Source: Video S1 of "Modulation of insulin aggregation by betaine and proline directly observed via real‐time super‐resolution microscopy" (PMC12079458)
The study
Cell-free. The authors let human insulin aggregate at 45°C, low pH and without shaking, a condition that favours spherulites, with or without betaine or proline. They follow single aggregates by REPLOM, a super-resolution method that localises labelled insulin molecules as they bind and bleach.

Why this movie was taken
It is an example of one aggregate with 100 mM proline, the medium dose. About 1 in 10,000 insulin molecules carries Alexa Fluor 647; TIRF imaging is on poly-L-lysine-coated glass, after pre-incubation to skip the lag phase. Exposure was 30 ms with a 30 s wait per frame; no clock is printed, so the start time is unknown. Three upper panels share the same coordinates (unlabelled, probably nm): black marks with pale yellow, thin black marks, and a yellow-on-purple map. The paper does not explain these panels; they are probably localisations and processed versions of them. The lower plot shows size against frame number; its axis says pixels, but the unit is unsure.

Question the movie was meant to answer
How do the shape and area of a single insulin aggregate change over time with proline present?

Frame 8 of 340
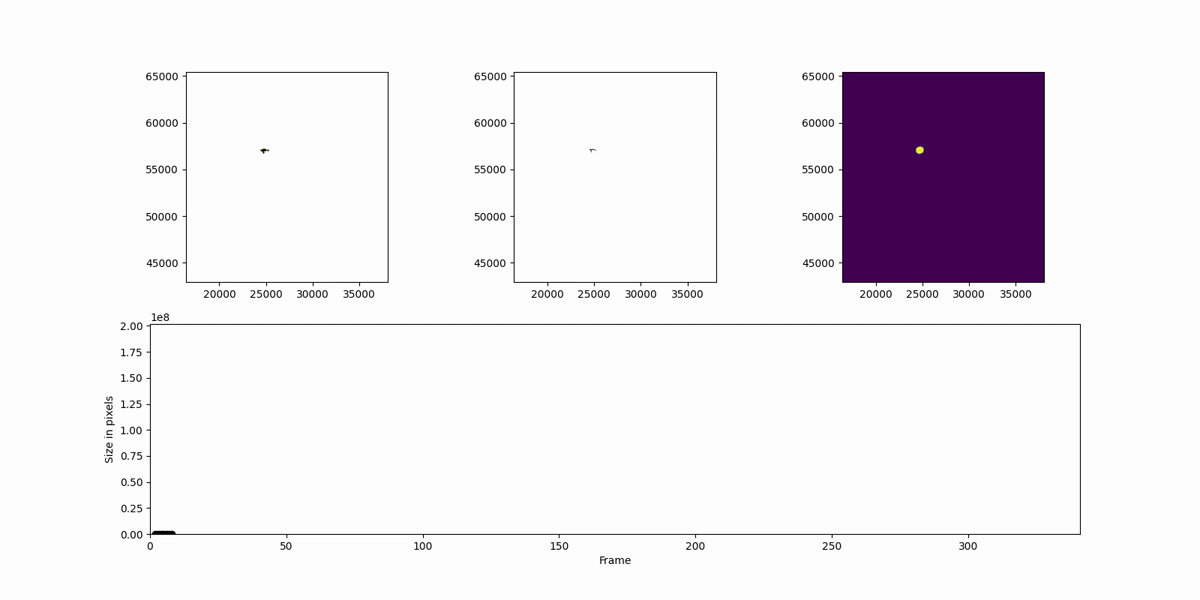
Human insulin is assembling here without cells, and the aggregate grows as insulin molecules add to it from solution. In other work, acid and heat favour insulin monomers and loosen their fold, so that they can nucleate and stack into β-sheet-rich, amyloid-like fibrils. In spherulites, such fibrils radiate from a dense core, but human insulin can also first grow as a line and then branch (PMC9392779). About one insulin in 10,000 carries Alexa Fluor 647; each labelled molecule is localised as it binds and then bleaches, so successive positions sample where the aggregate is growing. Proline, a small osmolyte, delayed and reduced fibril formation in stirred, acidic insulin (PMC4663473). The movie tests how one aggregate's shape and area develop with 100 mM proline present.

Insulin has already formed a small seed or young aggregate within these first four minutes, probably because pre-incubation carried it past the lag phase. Its first plotted localisations form one cluster about 0.9 µm long and half as wide. The size trace, whose axis reads nm² in the opening frames, is still close to zero on its scale. With only about ten marks, the uneven, slightly elongated outline could reflect sparse sampling as easily as directional growth, so neither a core nor radial symmetry can be judged yet.

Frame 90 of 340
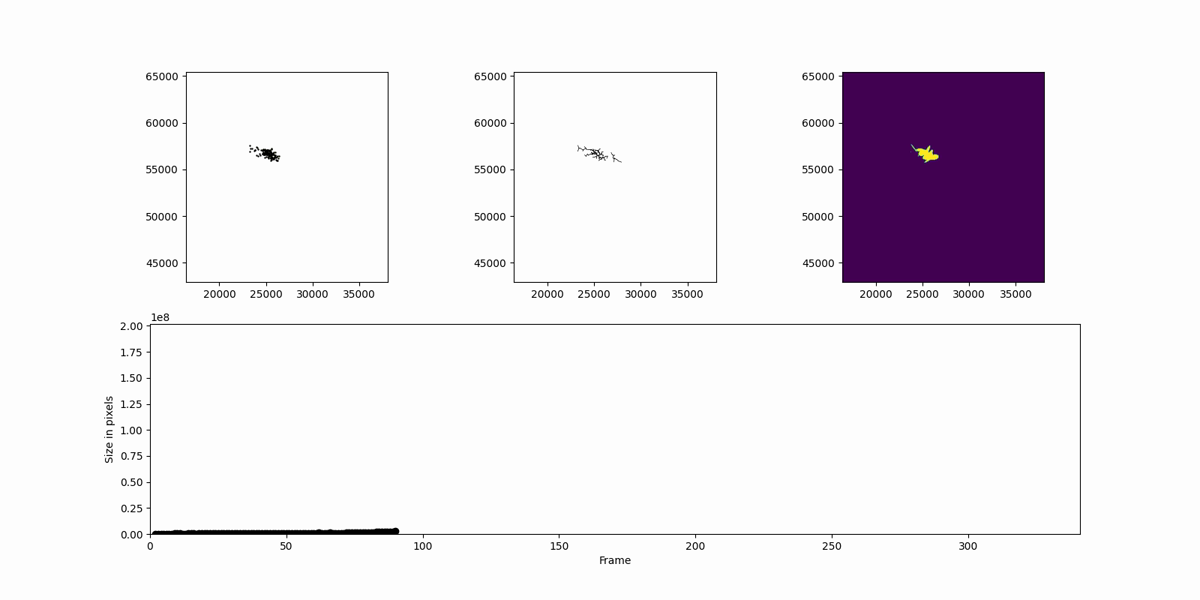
Insulin is adding to the aggregate unevenly, so the small seed is becoming an elongated, ragged body. In the first quarter of an hour the seed doubles, to about 1.6 by 1 µm by frame 36. It then mostly gains localisations inside that outline until about frame 67. By frame 76 it has sent projections from opposite ends, and by frame 83 the linked localisations span just over 3 µm. From about frame 84 a separate strand of localisations also lies beyond one end, in line with the body, bringing the full span to about 5 µm. The size trace lifts only slightly over these late frames, to about 2 million nm², or 2 µm².

Fibril tips probably capture insulin faster than the flanks. The detached strand could be an undersampled fibril running on from the tip, or a separate small aggregate. Branching or secondary nucleation on existing fibrils could add new tips, which would explain why growth picks up late. The repeated extension along one axis makes sparse sampling alone less likely than I first allowed, but TIRF misses growth away from the glass. No radial spherulite is evident yet, and proline's part cannot be judged without a proline-free aggregate.

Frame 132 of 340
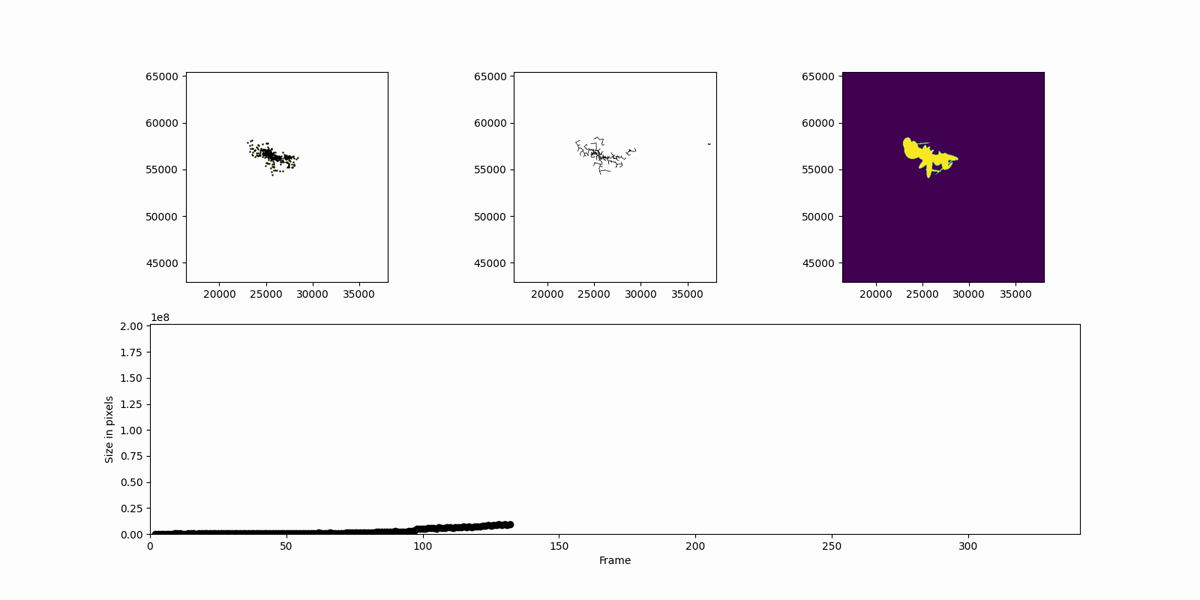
Insulin is now adding mainly along the aggregate's flanks, so the elongated body is becoming branched and broader. Over about 21 minutes its localisations widen from about 1.4 to nearly 4 µm across the long axis. Along that axis they lengthen less, from about 5 to 6.5 µm, counting strands not yet joined to the body. By frame 96 a side projection has formed near the middle, and it lengthens later; by frame 132 localisations also extend from the opposite flank. Branching or secondary nucleation on existing fibrils would explain these new sites better than elongation of the original tips alone.

The size trace rises several-fold, to about 9 million nm², but partly by a step near frame 97. There the strand already present beyond one end becomes linked to the body, lengthening the outlined aggregate from about 3 to 5 µm at once. That step is therefore regrouping rather than a burst of binding, although the link also supports the idea that the strand belonged to the same line of growth. The steadier climb afterward is better evidence of growth, probably because more fibril ends are capturing insulin. The outline remains lopsided, not yet a radial spherulite.

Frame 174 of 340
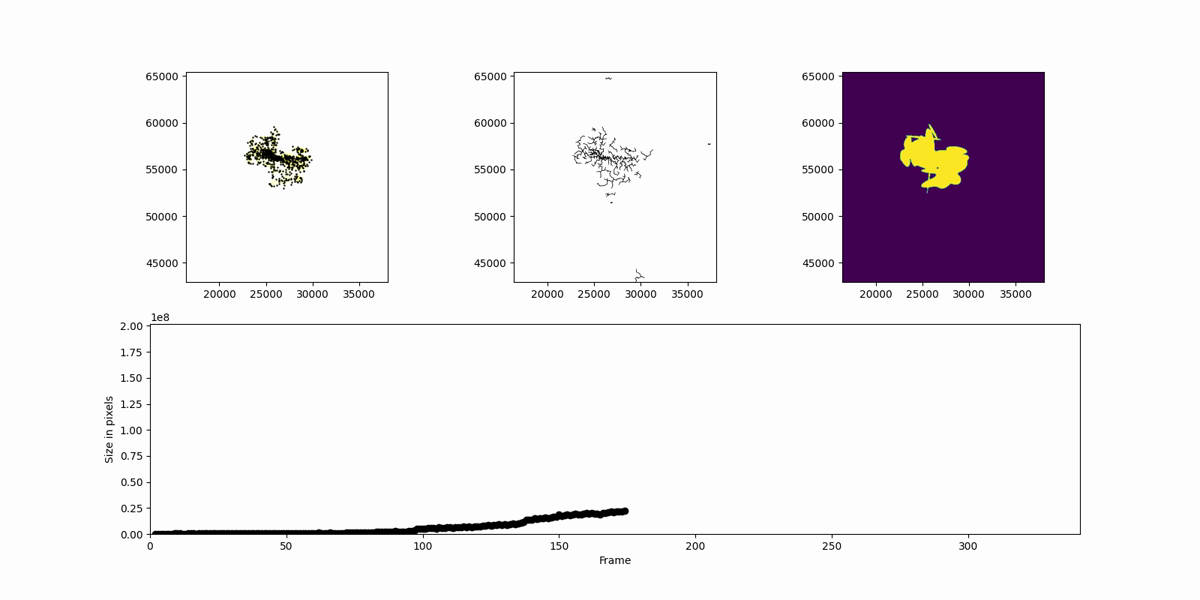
Insulin is now adding mainly along the flanks, so the elongated, branched body is filling out toward a rounder shape. Over about 21 minutes its localisations lengthen only from about 6.5 to 8 µm, while their width rises from about 4 to 7 µm. One flank gains a lobe by frame 139, built partly from strands already there. On the opposite flank new strands appear between frames 150 and 160, and the outline bulges over them only when they become linked, around frames 173-176. New fibrils branching from the sides and filling the gaps would explain this, and make a spherulite more plausible, though the outline is still uneven.

The size trace more than doubles, to about 22 million nm². It steps near frame 137, climbs, then flattens around frames 160-167 before rising again. The step marks the linking of earlier strands at one end and on one flank. The flat stretch is not a pause in binding, because localisations keep accumulating through it, partly in strands not yet counted. A few small patches away from the body remain unlinked and could be young outgrowths, separate aggregates or stray binding to glass.

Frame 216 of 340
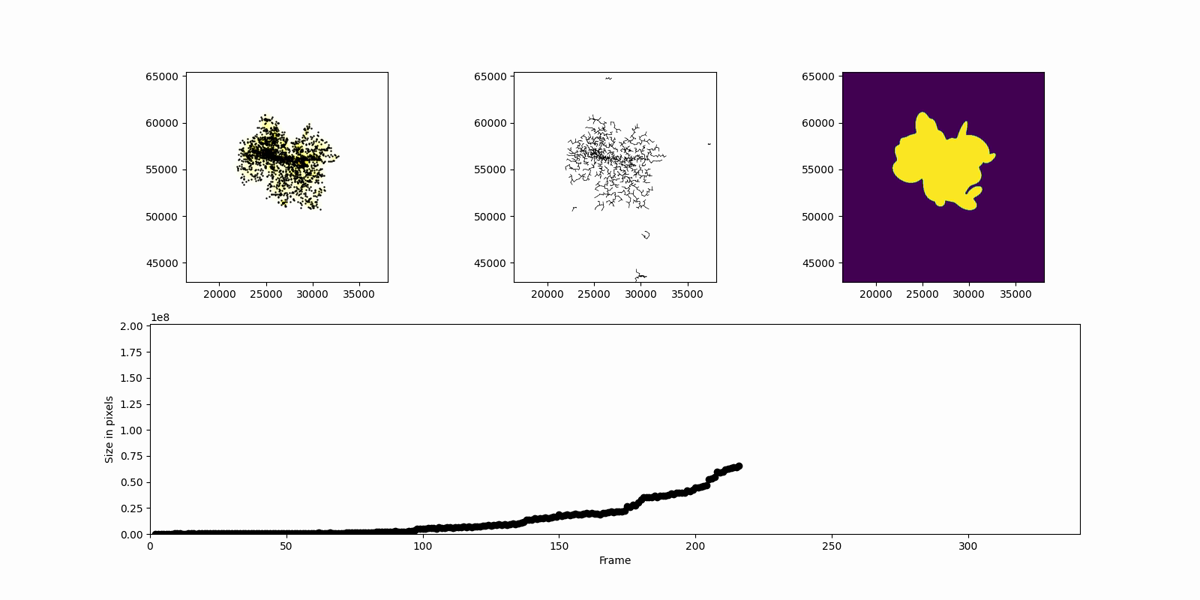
Insulin is now adding around most of the aggregate's edge, so the lobed body is becoming a broad, roughly rounded one. Over about 21 minutes the outline grows from about 7 to 10-11 µm across, and the size trace triples, from about 22 to 65 million nm². Expressed as a disc of equal area, the outlined radius gains nearly 2 µm.

That gain is not a clean front speed, because the trace jumps around frames 174-181 and 204-208, with a slower climb between. In both jumps most of the newly outlined localisations were already present. The first closes notches and takes in strands below the body and at its side; the second takes in strands that had formed beyond the lower flank. Insulin keeps binding through both without a large burst, so the front need not be speeding up. A longer edge carrying more branched fibril ends can account for the larger area gain.

The densest localisations still lie along the original elongated body, suggesting a spherulite-like aggregate spreading from a line rather than a point, as reported for some human insulin spherulites (PMC9392779). The edge remains lobed, and new outlying patches stay unlinked.

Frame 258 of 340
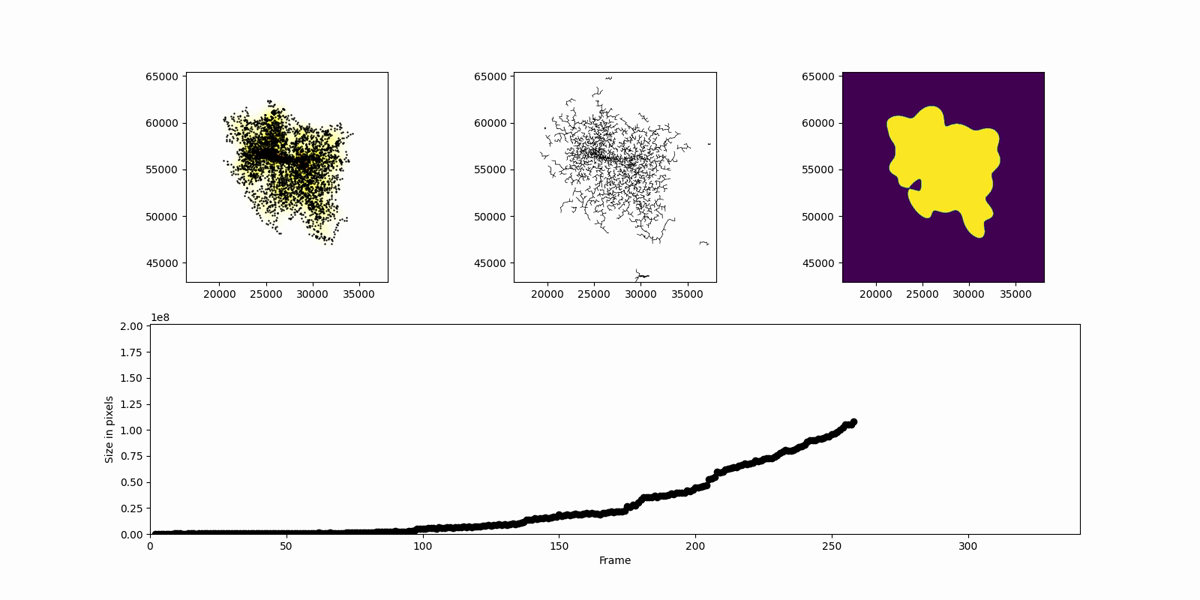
Insulin continues to add around the whole edge while also binding behind it, so the aggregate spreads and fills in together. Over about 21 minutes the outline widens from 10-11 to roughly 12 by 14 µm, and the size trace climbs fairly smoothly from about 65 to 108 million nm². Localisations also thicken between the original elongated body and the edge, probably because fibrils branch into the gaps.

One lower corner advances furthest: a projection appears by about frame 235, broadens, and by frame 254 reaches to where a separate patch had lain, apparently absorbing it. Part of that advance is the linking of strands that had already formed ahead of the outline. A shoulder on the opposite side grows later. The notch on the lower flank opens and closes in the outline, but localisations there stay sparser than around it throughout, so it may be a thinly filled gap rather than a passing sampling effect.

The equal-area radius gains about 1.3 µm, roughly 0.06 µm per minute, without large jumps. A front moving at a steady speed along a lengthening edge would explain why the area climbs.

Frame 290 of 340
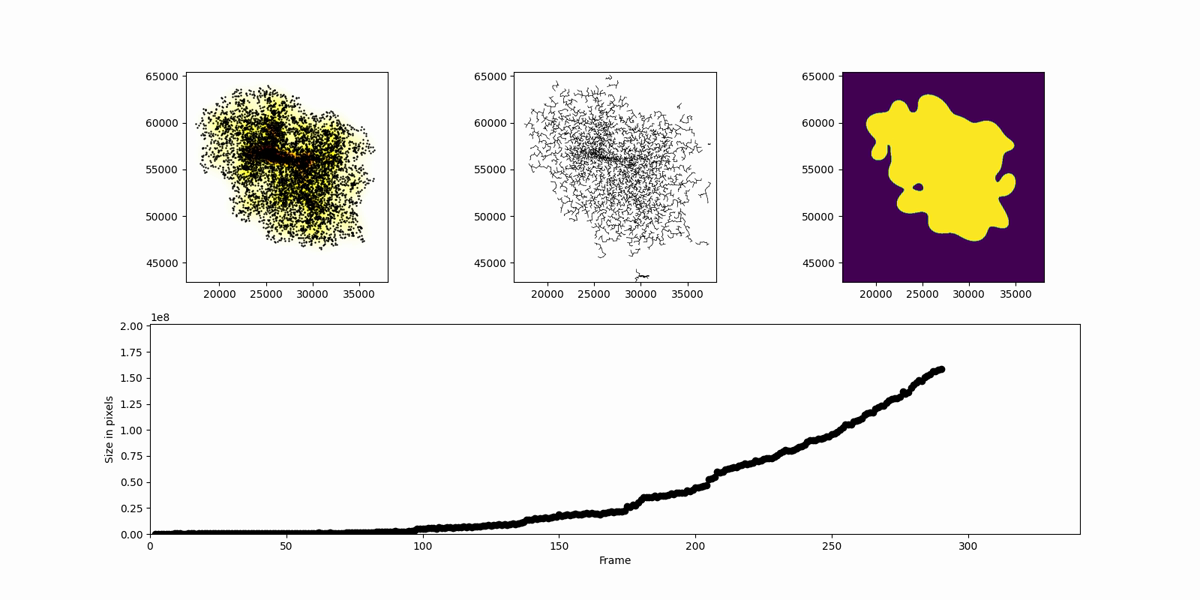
Insulin keeps adding around the whole aggregate, and the lagging flanks catch up with its earlier projection, so it becomes broader and rounder. Over about 16 minutes the outline grows from roughly 12 by 14 to 16 by 16 µm. The lower corner that had led barely advances, while the flank beside it fills outward. The opposite upper flank also pushes out, starting by frame 269.

The size trace climbs from about 108 to 158 million nm² with no large jumps. In equal-area radius that is about 1.2 µm, a rate similar to or slightly above the previous interval's. A nearly steady front can therefore explain the steepening area curve, because a longer edge probably holds more growing tips. Behind the front, binding into the remaining gaps also continues at a nearly steady rate until about frame 280. Any later dip is small, so there is no clear sign yet that insulin is running short.

Side lobes join and separate at the edge, probably through sparse sampling. The shape now fits a spherulite better, though the densest localisations still mark the original elongated body.

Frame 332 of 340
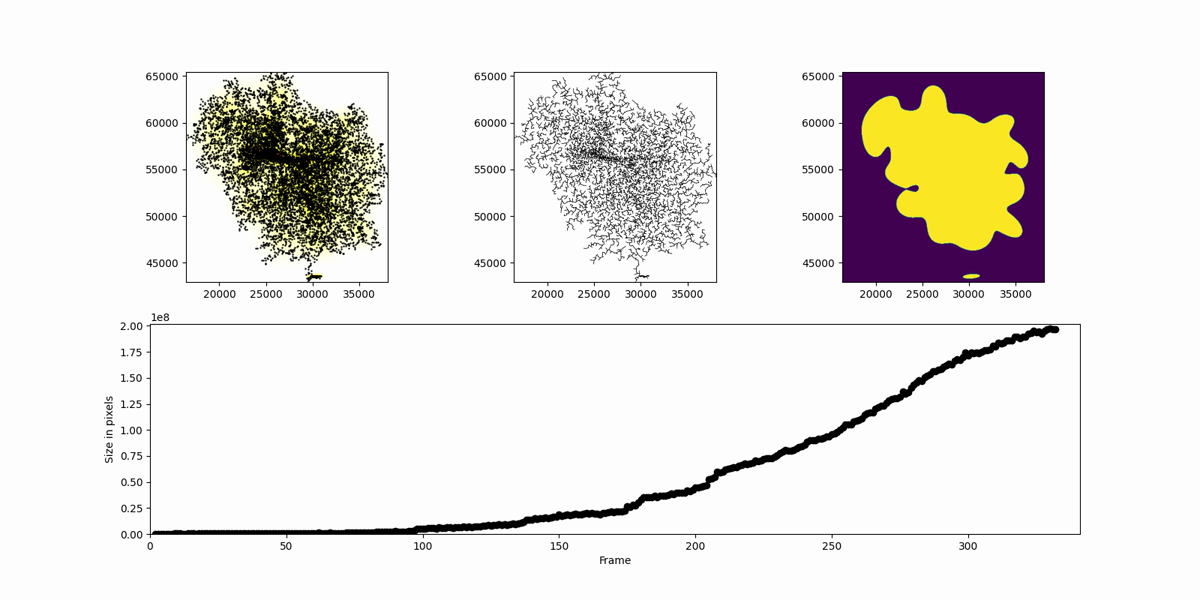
Insulin is still adding around the edge and within the aggregate, but binding is slowing in both places. Over about 21 minutes the outline widens from roughly 16 to nearly 18 µm in both directions. The size trace rises from about 158 to 197 million nm², bending over from around frame 300. The equal-area radius gains only about 0.8 µm, roughly half the previous rate per minute. Inside the aggregate, binding into still-open gaps falls earlier, from about frame 290, to roughly a third of its earlier rate by frames 310-330.

A shared fall at the edge and inside fits insulin running short, though crowded tips, or fibrils growing out of the TIRF field, could also slow both. The front may look slower than it is: detached strands, present beyond the edge in every earlier interval since frame 90, are gone from about frame 310. The analysis may omit late localisations that never became joined to the aggregate. The panel limits probably just enclose the data, because only a few localisations touch them and the edge tapers there.

The edge remains lobed, with notches opening and closing, so the aggregate is spherulite-like rather than smoothly round. A compact patch beyond the lower edge, present long before, becomes linked at frame 318 through a thin trail of localisations, though its outline stays separate. Whether fibrils connect them is uncertain.

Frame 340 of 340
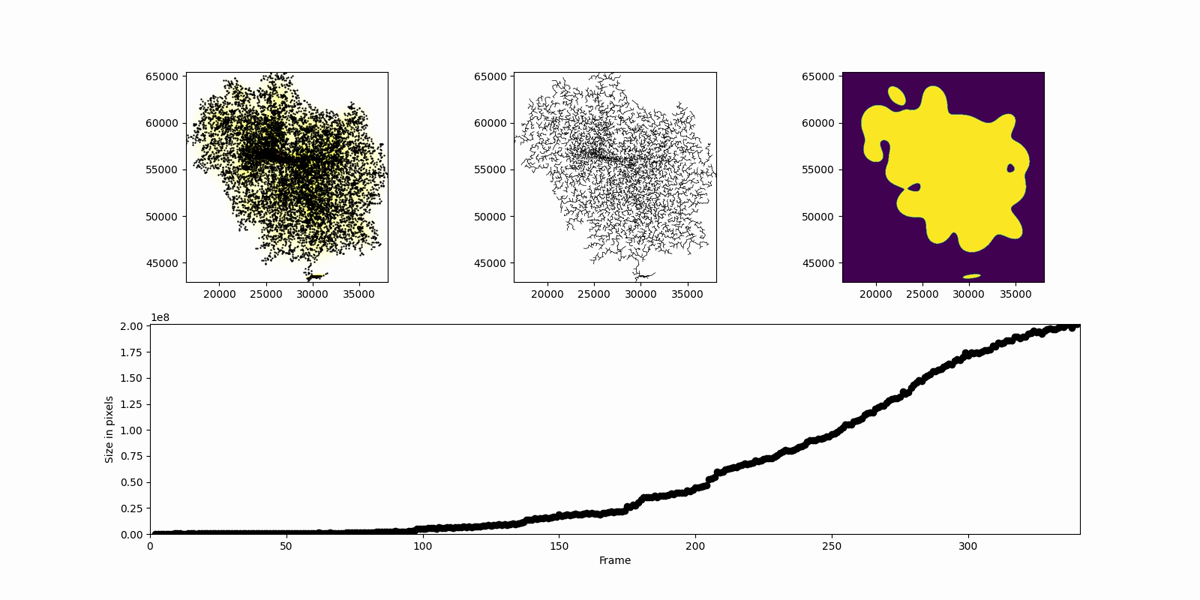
Insulin binding barely changes the aggregate over these last four minutes. The size trace creeps from about 197 to 200 million nm², roughly 200 µm², localisations increase by only a few per cent, and no part of the edge advances clearly. Notches and small holes open and close from frame to frame, and a tip of one upper lobe detaches only in the outline while its localisations stay in place. The patch below keeps its own outline although the thin trail still joins it to the body. These shifts reflect sparse sampling, not fibrils breaking or insulin leaving.

The continued bend in the trace fits slowing growth, but four minutes is too short to establish a plateau. Depleted insulin, crowded tips and growth out of the TIRF field all remain possible. The outer front is the least certain part, because localisations arriving this late have little time to become joined to the aggregate and be counted.

Over the whole movie, an elongated seed branched, filled in and became a lobed, spherulite-like aggregate, growing slowly, then faster, then slowing. Proline's contribution still needs a proline-free comparison.

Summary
Without cells, insulin built a lobed, spherulite-like aggregate from a small seed. Each localisation reports a labelled insulin molecule, so accumulated positions trace where insulin binds. Times count from the movie's start, at 30 s per frame; the opening frames label the size axis nm².

The seed, under 1 µm long when first plotted, reached about 1.6 by 1 µm by 18 minutes, then mostly filled in until about 35 minutes. Projections then extended from opposite ends, spanning about 3 µm by 45 minutes, or 5 µm with a detached strand in line with them. By 66 minutes (frame 132) side branches had appeared and the body was 5-6 µm long. Insulin then filled the flanks and added around most of the edge; the outline reached 10-11 µm by 108 minutes (frame 216) and about 16 µm by 145 minutes (frame 290). Binding inside the aggregate fell from about 145 minutes and expansion slowed after about 150, ending near 18 µm at 170 minutes. Sparse localisations reach a little beyond that outline.

Branching or secondary nucleation probably supplied new fibril ends, so area growth steepened. Because binding fell inside as well as at the edge, insulin depletion is a good candidate for the slowing. Crowded tips or growth out of the TIRF field remain possible, and late, unjoined localisations may have been left out.

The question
The movie answers this partly. With proline present, this aggregate changed from a small seed (frame 8) to an elongated, branched body (frame 132), then a broad, lobed one (frames 216 and 290). It became rounder but never smoothly round (frame 340). Its area rose from near zero to about 9, 65, 158 and finally 200 million nm², about 200 µm². Growth was slow, then faster, then slowing, with no established plateau. Steps near frames 97, 137, 175 and 204 mostly mark strands already present becoming linked to the body. Proline's effect cannot be judged from one aggregate without a proline-free comparison. Single aggregates vary widely: the two betaine aggregates in the companion movies end near 480 and 13 µm². The true lag is unknown because pre-incubation preceded imaging.

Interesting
1. The densest localisations keep marking the original elongated body, even at frame 340. Age alone does not explain this: until about frame 290, open space along that body gained localisations nearly as fast as its flanks or faster, often about twice as fast. A dense or thick core that first grew as a line, then branched, would fit earlier work on human insulin (PMC9392779). I am moderately confident of the pattern, not the cause. Electron microscopy of young aggregates and 3D localisation would test whether the body is denser or only thicker.

2. Localisation-poor gaps lie on opposite sides of that body, one about 2 µm away and one about 3 µm away, and both stay sparser than their surroundings from frame 216 to 340. In other materials, sheaf-like spherulites can leave paired "eyes" beside their origin. The gaps last too long to be a flicker, but similarly sparse spots exist nearer the edge and the pair is not symmetric, so my confidence in eyes is low. Denser labelling, 3D imaging and repeat aggregates would test this.

3. Equal-area radius grew by roughly 0.06-0.08 µm/min over frames 216-290, then about 0.04 over frames 290-332. A nearly steady front, later slowed, could explain the area curve; a constant radial speed is what attachment-limited growth would give (PMC9392779). Binding into open interior gaps fell to about a third over the same late period. I am moderately confident in the slowing, less in its cause or its exact size at the edge. Adding fresh unlabelled and labelled insulin at the same ratio, measuring free insulin, imaging in 3D, and repeating the analysis with all late localisations kept would separate the explanations.

